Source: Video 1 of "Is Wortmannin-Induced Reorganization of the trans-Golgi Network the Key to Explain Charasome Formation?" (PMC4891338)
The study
The authors treat the giant internodal cells of the green alga Chara australis with wortmannin, an inhibitor of PI3 and PI4 kinases, and examine endocytosis, endosomal organelles and charasomes (convoluted plasma membrane domains).

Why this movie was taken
It is the solvent control (DMSO, no wortmannin) for live imaging of dye uptake. Cells were pretreated with solvent for 2.5 h, pulse labelled with the styryl dye AM4-65 (methods: 10 µM, 5 min), then kept in dye-free control solution for 30 min before time series were taken. Red is AM4-65, which marks the plasma membrane, including charasomes, and organelles involved in endocytosis. The single panel shows the cell cortex by confocal microscopy, as a single optical section about 1.2 µm thick; vertical image sides are parallel to the long axis of the cell. The white circle was added by the authors to mark an area of interest. Frames are 3.7 s apart, 25 frames, about 1.5 min in all. Scale bar 2 µm.

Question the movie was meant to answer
Which dye-labelled structures are present in the cortex of a control cell, what are their sizes, and do any of them move?

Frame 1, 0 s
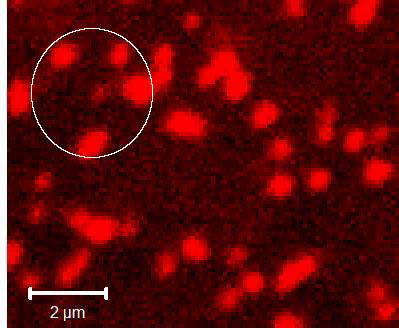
The cortex of this *Chara* internodal cell is a thin, largely stationary layer of cytoplasm under the plasma membrane; beneath it, actin and myosin drive the streaming endoplasm. AM4-65 inserts into the outer leaflet of the plasma membrane and cannot readily cross it, so dye reaches internal organelles mainly by endocytosis, in plants typically through the trans-Golgi network/early endosome and then multivesicular endosomes. Charasomes, thought from other work to be rich in proton pumps, stay continuous with the surface and stain strongly because their folds pack much membrane into a small area. PI3 and PI4 kinases make lipids that guide endosomal trafficking; this solvent-treated cell shows the arrangement without wortmannin.

About 30 min after the pulse, labelled membrane is concentrated in many discrete bodies above a faint haze, probably plasma membrane seen face-on. The strongly labelled round to elongated bodies, about 0.5–1.4 µm long and sometimes touching in larger clusters, are probably charasomes; their near-saturated signal may make them look slightly too large. Fainter spots of about 0.4 µm, including one near the middle of the circled region, could be endosomal organelles, small charasomes, or bodies partly outside the section. Shape and brightness cannot separate these in one frame; movement would favour free organelles over membrane-anchored charasomes.

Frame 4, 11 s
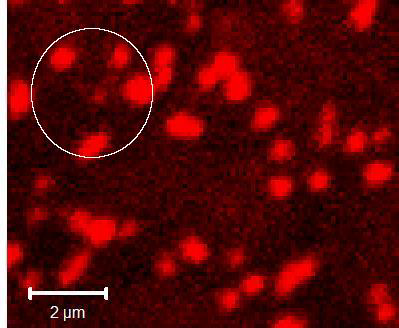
The labelled bodies stay anchored in the cortex over these 11 s: the strongly stained ones keep their positions relative to one another, and the three-lobed cluster holds its outline. All share a drift of about 0.04 µm, more likely a slight movement of the whole cell than transport. Streaming in characean endoplasm is known to reach 100 µm/s (PMC8211606), so anything carried in it would cross this roughly 10 µm field in a fraction of a second. These bodies therefore sit outside the stream, as expected for charasomes continuous with the plasma membrane.

The faint spot in the circle also stays put, but it has company: from 4 to 11 s a weaker patch of labelled membrane stands about 0.45 µm from it, toward the small body near the circle's edge, where nothing distinct lay at 0 s. An endosomal organelle may have come into the section and paused there. Staying put does not make the central spot a charasome either, because an endosome can be tethered to cortical actin or the ER for longer than 11 s. No organelle has yet been seen to travel.

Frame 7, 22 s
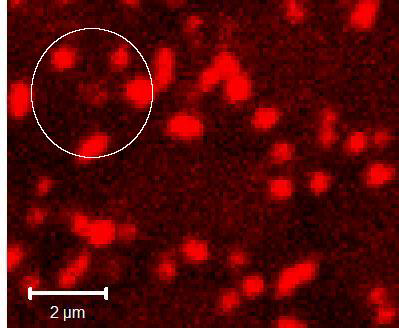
The strongly labelled bodies remain fixed in the cortex through 22 s: the three-lobed cluster, the pairs and the elongated bodies keep their spacing to within a few hundredths of a micrometre. This further supports anchorage, as expected of charasomes, though a tethered organelle would look the same.

Weakly labelled membrane is on the move between them. The faint central spot in the circle keeps its place, but the patch beside it does not: it touches the spot at 15 s, lies about 0.4 µm off toward the elongated body at 18 s, and is on the opposite side by 22 s. That makes the central signal look spread out, and fits a small endosomal organelle wandering around a fixed body.

A second patch appears beside the round body at the circle's edge at 18 s, and a similar one stands below the left arm of the cluster at 22 s, about 1 µm away. If they are one organelle it moved at about 0.26 µm/s, far slower than streaming. A third patch appears near a rod-shaped body at 18 s and is still there, fainter, at 22 s. All of these stand clear of the background noise, so mobile endosomes are the likeliest reading, although 3.7 s gaps leave the identity between frames a guess.

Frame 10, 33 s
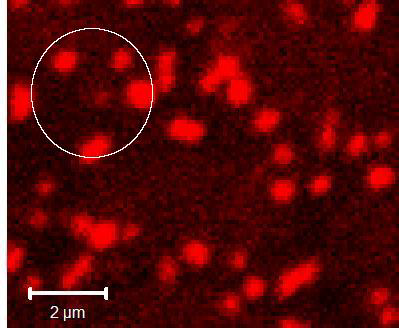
The strongly labelled bodies, probably charasomes, stay anchored through 33 s. The whole population slides together by less than 0.1 µm, mainly along the cell's long axis, continuing the slow drift, while neighbours keep their spacing. A common shift like this fits slight movement of the cell or cortex; motors pulling individual organelles would be expected to scatter them.

The faint body in the circle stays at its site in all three frames, as a tethered endosome or a small charasome would. Around it, weakly labelled membrane still shifts: a patch lies between it and the two bodies near the circle's edge at 26 s, then another stands about 0.8 µm away, toward the large body outside the circle, at 30 s, and neither is there at 33 s. One wandering organelle making steps of 0.5–0.8 µm, or about 0.14–0.23 µm/s, would explain the sequence, but so would separate endosomes entering and leaving the section.

The patch below the cluster's left arm is gone by 26 s, and at 30 s a patch stands between that place and the round body at the circle's edge. The one near the rod-shaped body has moved no more than 0.25 µm by 26 s and then fades. Endosomes in this cortex therefore seem to move in short, irregular steps, with no sustained run in one direction.

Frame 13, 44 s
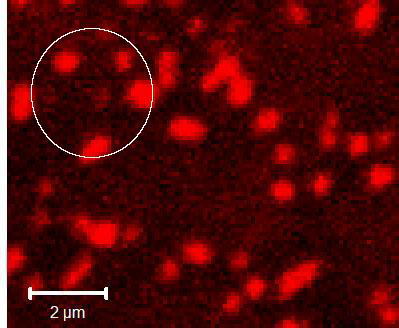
The strongly labelled bodies, probably charasomes, are still anchored in the cortex at 44 s: the cluster, pairs and rod-shaped bodies keep their spacing, and the shared slide along the cell axis has almost stopped. Even without motors, a free organelle of this size, with a guessed diffusion coefficient of 0.01 µm²/s, would typically wander about 1 µm in 44 s. These bodies stay within roughly 0.1 µm of one another's reference positions, so something holds them, most simply continuity with the plasma membrane.

A new weak body appears at 44 s on the edge of the circle, about 0.8 µm from the small body there, where only haze lay at 37 and 41 s. Its onset between two frames fits an endosomal organelle arriving from the side or rising into the section; growth of a charasome would hardly be so quick. A fainter, smaller patch stands farther along outside the circle at 44 s, and a weak one lies beside the large body on the opposite side at 41–44 s.

The central body in the circle stays in place, a little more diffuse at 44 s. The two weak spots below the circle look dimmer and more ragged at 44 s without moving away, which a slight focus change or noise could explain.

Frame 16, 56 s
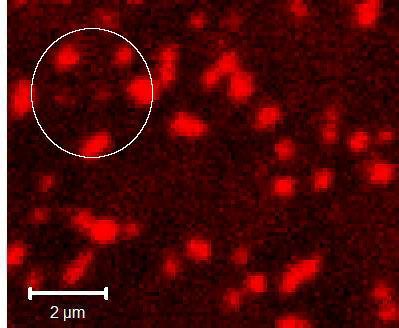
The cortex reverses its slide: after moving about 0.12 µm one way and then pausing, the whole layer goes back about 0.1 µm along the cell's long axis between 44 and 56 s. The strongly labelled bodies, probably charasomes, keep their spacing through the turn. Backward and forward motion as a unit suggests a small movement of the cell or its mount, not motor transport of each body.

The weak body on the circle's edge moves independently of this layer. It is at its 44 s site, give or take 0.2 µm, at 48 s, lies about 0.4 µm farther out, beyond the circle, at 52 s, and stays there, brighter, at 56 s. A membrane-anchored charasome should not leave its neighbours like this, so it is probably an endosomal organelle that made one short step and was then held again. The step assumes that it is the same body in successive frames.

Inside the circle the faint central body persists, and a second weak body appears on its far side from the round edge body at 52 s, not seen at 48 s; by 56 s it has moved about 0.14 µm against the drift. It too is probably a small endosome. The two weak bodies below the circle, ragged at 44 s, are compact again by 52–56 s at the same sites, so that change was reversible.

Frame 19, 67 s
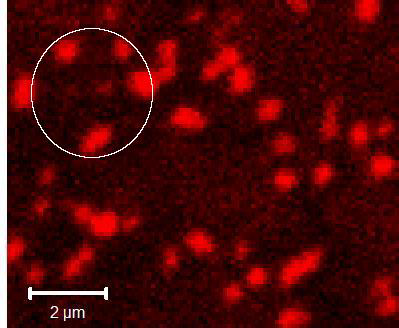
The cortex as a whole carries its labelled membrane about 0.17 µm along the cell's long axis over these 11 s, faster than in the previous interval and in the same direction. The strongly stained bodies, probably charasomes, keep their spacing while they move, so they remain fixed to a common layer. At roughly 0.015 µm/s this is more than a thousandfold slower than typical characean streaming, so slight movement of the cell or its cortex is likelier than motor transport of each body.

The second weak body in the circle does not ride with the layer. By 59 s it has gone another 0.18 µm against the drift, about 0.3 µm in the 7 s since 52 s, and at 63 s it is no longer there. Movement against its surroundings followed by disappearance is what a small endosome would do on leaving the section. At about 0.04 µm/s this fits drifting on a loose tether as well as slow transport along the cortical cytoskeleton.

The faint central body moves with the layer and stays near the same neighbours, as a tethered endosome or a small charasome would. The weak body that stepped beyond the circle also now rides with the layer from 59 to 67 s, so whatever moved it has probably let go or been replaced by an anchor.

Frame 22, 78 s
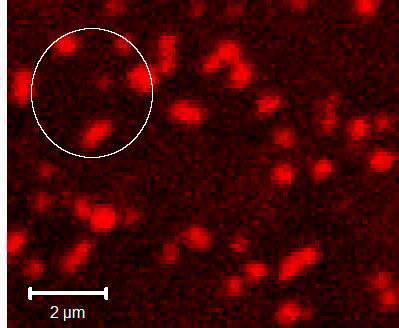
The cortex is still sliding as a single layer along the cell's long axis, by roughly 0.14 µm over this interval and a little slower than in the last one. The strongly stained bodies, probably charasomes, keep their spacing as they ride along, and the long rod and its round neighbours move by nearly the same amount. After 78 s, with no strong body having changed its neighbours, membrane anchorage remains the simplest explanation.

The faint body in the circle is flattened at 70 s, then a compact dim spot at 74–78 s, displaced by the same amount as the layer. This strengthens the case that it is held there, as a tethered endosome or a small charasome, but does not decide between them. The weak body beyond the circle still travels with the layer, so an organelle that arrived late can apparently be held for tens of seconds. The second spot inside the circle does not reappear convincingly.

Fresh weak signal appears among other charasomes: between the weak elongated body and its round neighbours, a hazy patch at 74 s lies about 0.3 µm from its first place at 78 s. It is probably another endosome moving between anchored bodies. The small body near the circle's edge has been carried under the drawn line, so its apparent dimming says nothing about membrane loss.

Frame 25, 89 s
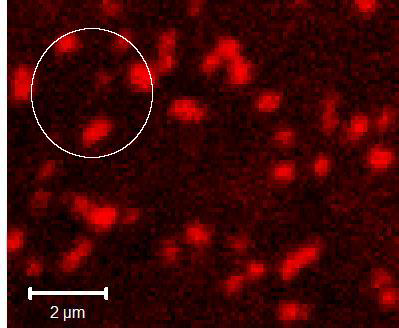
The cortex keeps its labelled membrane in place to the end of the series, and its shared slide along the cell's long axis slows to about 0.06 µm over this interval. The strong bodies, probably charasomes, have kept their neighbours for 89 s, as expected of domains anchored in the plasma membrane.

Several weaker bodies, including small ones near the long rod, become more diffuse by 85–89 s without leaving their sites. The haze fades as well, so bleaching or a slight depth change is likelier than membrane loss.

The faint body in the circle is smeared at 81–85 s, and at 89 s is still near the same neighbours, so tethered endosome or small charasome both remain possible. The weak body beyond the circle also keeps its place in the layer. The hazy patch between the weak elongated body and its round neighbours is back near its 74 s place at 81 s, about 0.3 µm from where it was at 78 s. It is gone at 85 s, and a similar patch is there again at 89 s. An endosome moving back and forth, and in and out of the section, among anchored charasomes would look like this, although several organelles could share the site. Small endosomes therefore move over short distances here, but no long directed run is visible, and fast organelles could escape 3.7 s sampling.

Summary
AM4-65 stains the plasma membrane and is carried inward by endocytosis, so in this solvent-treated cortex it can mark both surface domains and organelles. About thirty stained bodies, most of them strong and probably charasomes, kept their neighbours from 0 to 89 s. This fits anchorage in the plasma membrane or stationary cortex, outside the streaming endoplasm.

The whole layer moved together, about 0.12 µm one way along the cell's long axis by 33 s, paused, then went about 0.47 µm back by 89 s, with about 0.1 µm of sideways shift early on. Moving back and forth as a unit suggests motion of the cell or mount, not transport.

The faint central body in the circle rode with this layer throughout. Weaker bodies did not: patches changed place around it between 4 and 30 s, one moved about 0.3 µm against the drift from 52 to 59 s and vanished, and another appeared at the circle's edge at 44 s, stepped about 0.4 µm outward by 52 s and then stayed with the layer. Haze and weak bodies lost about a third of their signal, mostly after 30 s, probably through bleaching or depth change.

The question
Largely answered. The control cortex contains strongly labelled round, elongated and clustered bodies, single ones mostly 0.5–1.4 µm long and probably charasomes, plus weaker spots of about 0.3–0.5 µm that could be endosomes or small charasomes. Size alone cannot sort them: endosomes in streaming *Chara* endoplasm, labelled with another tracer, measured 0.28–1.1 µm (PMC8211606). The smallest lie near the resolution limit, and near-saturated signal may enlarge the strong ones.

The strong bodies do not move independently; their spacing holds to within about 0.1 µm. Some weak bodies do move, in short steps at roughly 0.04–0.26 µm/s, and enter or leave the section. These are probably endosomes. Linking patches from frame to frame is partly a guess, no long directed run is seen, identities remain inferred without a second marker, and fast organelles could escape 3.7 s sampling.

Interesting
1. A weak body appears at the circle's edge at 44 s, lies about 0.4 µm farther out at 52 s, then stays with the layer to 89 s. An endosome may have arrived, stepped along the cortex and become tethered. I am fairly sure of the appearance and the shift, less sure that it is one body, and unsure of the anchor. Fast z-stacks would show whether it came from the side or from below. *Chara* is still refractory to transformation (PMC8211606), so identity needs antibodies after fixing the dye; the RAB5-type protein ARA6 would be a poor choice, as it also sits on charasomes (PMC3871812). Antibodies to the TGN or to ARA7 could be tried.

2. Weak patches keep reappearing in small areas, beside the central body of the circle early on and among the bodies next to the weak elongated one at 74–89 s. Endosomes may be confined there by the charasomes or held on local actin or ER; this is a guess from few events. Faster sampling with actin and ER labels, before and after cytochalasin, would test it.

3. Several rods lie oblique to the cell axis with similar tilt, although others tilt differently. The cortical cytoskeleton or streaming direction might orient charasome growth; this is a guess from few bodies. Measuring orientation across many cells with labelled microtubules and actin, then after depolymerising each, would test it.

